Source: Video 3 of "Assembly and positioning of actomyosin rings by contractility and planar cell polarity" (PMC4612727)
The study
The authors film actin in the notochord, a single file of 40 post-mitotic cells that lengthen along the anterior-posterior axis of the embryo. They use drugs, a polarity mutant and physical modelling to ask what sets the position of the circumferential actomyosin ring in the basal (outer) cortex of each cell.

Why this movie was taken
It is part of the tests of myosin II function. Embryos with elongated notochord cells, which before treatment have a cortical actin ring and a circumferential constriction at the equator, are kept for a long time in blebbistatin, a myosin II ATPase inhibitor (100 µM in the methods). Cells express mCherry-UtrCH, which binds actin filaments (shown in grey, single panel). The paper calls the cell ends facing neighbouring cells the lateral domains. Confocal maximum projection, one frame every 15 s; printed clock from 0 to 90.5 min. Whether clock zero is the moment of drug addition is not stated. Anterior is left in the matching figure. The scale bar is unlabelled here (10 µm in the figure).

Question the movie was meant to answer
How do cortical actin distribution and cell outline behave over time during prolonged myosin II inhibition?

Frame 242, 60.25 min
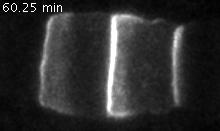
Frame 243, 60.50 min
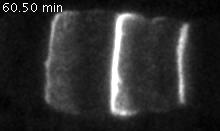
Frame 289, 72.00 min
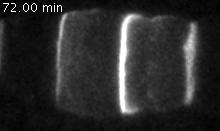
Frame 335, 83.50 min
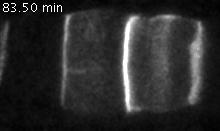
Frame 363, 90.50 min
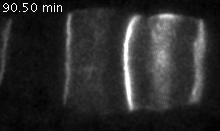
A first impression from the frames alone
A second actin belt assembles directly at the equator, bypassing the anterior edge. Seen: after the first belt has shrunk to stubs at the left (probably anterior) contact, diffuse actin gathers at mid-face from about frame 305, sharpens by frame 335 and strengthens in place to frame 363, with dark cortex on both sides throughout. Known, from memory of the parent study: rings are described as forming near the anterior edge and then moving to the centre as contractility rises. The second belt shows no such transit. Inference: after a first cycle the cell may keep an equatorial cue (geometry, cortical landmark, residual crosslinker) that can nucleate a belt locally, or recovering myosin may gather filaments symmetrically. Either would be a second assembly route.

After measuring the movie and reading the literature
Second actin belt appears at cell middle
In one sea-squirt notochord cell kept in a myosin-blocking drug, a new actin belt rose at the cell's middle after the first had faded at the front, an event the authors already report and plot; only 1 of the 4 later-belt events I could measure showed it clear of the front edge from the start.

What could not be tested comes first. The reader's second assembly route needs the source of the filaments, the state of myosin and a cue. None is visible in this actin-only projection, and my flow measurement failed its positive control. The repeat test came out against a general claim: only 1 of 4 measurable later-belt events shows a belt clear of the anterior edge as it emerges.

The observation itself holds in the bright cell of Video 3. Notochord cells carry an actin belt at mid-cell; under blebbistatin it slides forward and fades. Then actin at 40-62% of cell length rises from 42 at frame 247 to 102 at frame 361, while the cortex in front stays near 48 (from frame 289) and that behind near 39-43. The belt peaks at 53-54% when first distinct, then drifts to 49%. The gap in front of it deepens from 0.23 to 0.66 of peak height; the same measure finds the known first ring at 0.43-0.47. The rise is nearly simultaneous over the visible height and follows no acquisition jump, so roll or refocus is unlikely. The middle was not blank before: it brightens slowly from about frame 265, and a faint streak moves forward with the new constriction. The anterior contact dims meanwhile, but by much less than the middle gains.

Other events differ. The left neighbour brightens only diffusely. In Video 4, ring 2 is joined to the anterior actin at 118-139 min before standing at 38-41% of cell length, and ring 3 is broad with almost no gap. Video 2 ends too early.

For this cell, local equatorial assembly is the best explanation, about 70%. Talin staying at the equator under drug fits a landmark. Recovering contractility, weakened polarity (the model without polarity makes a central ring directly, Figure 7A) and diffuse transport remain open.

The event is not new. The movie's title names it, Figure 2H and 2I show it, and Figure 2-supplement 1C plots a second ring from its first appearance near the equator with the same slight forward drift. The Results describe it and the Discussion infers additional signals for ring formation. What remains is an explicit contrast with the paper's rule that rings form anteriorly, resting on one cell. Observation confirmed; interpretation partly supported; in the source paper.

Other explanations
Not exclusive of each other or of local assembly.
1. Recovering contractility gathers filaments symmetrically. For: washout returns rings to the equator. Against: the second ring itself is later lost anteriorly and a third follows. Myosin and drug activity not imaged. About 25%.
2. Weakened polarity. For: blebbistatin variably depolarises Prickle (2 of 18 cells polarised in one set, 31 of 43 in another), and the source model without polarity forms a ring directly at the centre when contractility rises (Figure 7A). Against: second rings still leave anteriorly. About 20%.
3. Transport from the anterior contact, too diffuse to see. For: contact dims; Video 4 ring 2 emerges joined to anterior actin; flow untested. Against in this cell: flat gap, visible loss too small. About 20%.
4. Roll, drift or refocus. Against: simultaneous rise in all height bands, no jump after frame 243. About 3%; no 3D stack to exclude it fully.

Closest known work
Nearest: PMC4612727 (opened), the source: same movie, same event, plotted position, n = 6 for first-ring loss, and the extra-signal inference. What is left: only the explicit wording 'bypasses the anterior edge', which 1 of 4 measurable events supports.
PMC3913557 (opened, passages): normal equatorial ring and equatorward filament flow in these cells; alpha-actinin mutant mislocalises the ring; no second ring in the passages read.
PMC4417934 (opened, passages): blebbistatin variably depolarises Prickle in Ciona notochord; no ring followed over time there.
PMC5863765 (opened, passages): fission-yeast rings assemble at the equator without cytokinetic cues; similar principle, different organism, no drug cycle.
PMC13042197 (opened, passages): cyclic detachment of actomyosin bundles from the basal equatorial ring in ascidian notochord; not drug-driven ring loss and regrowth.

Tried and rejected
Texture cross-correlation for flow: small, mixed, mostly anteriorward values; with static pattern removed and early frames as positive control it missed the published flow, so discarded as inconclusive. Roll/refocus: tested with height bands and frame jumps, unlikely. Left neighbour belt: diffuse only. Video 4 peak positions in a check that read 18% are the edge of the search window, not true peaks; replaced by the gap test in a check, whose own window starts at 25%. Two blank rows in the a check kymograph were not used. Not possible here: filament tracking, myosin imaging, drug refresh, photoconversion, 3D stack. Searches found no other report of serial rings in these cells.

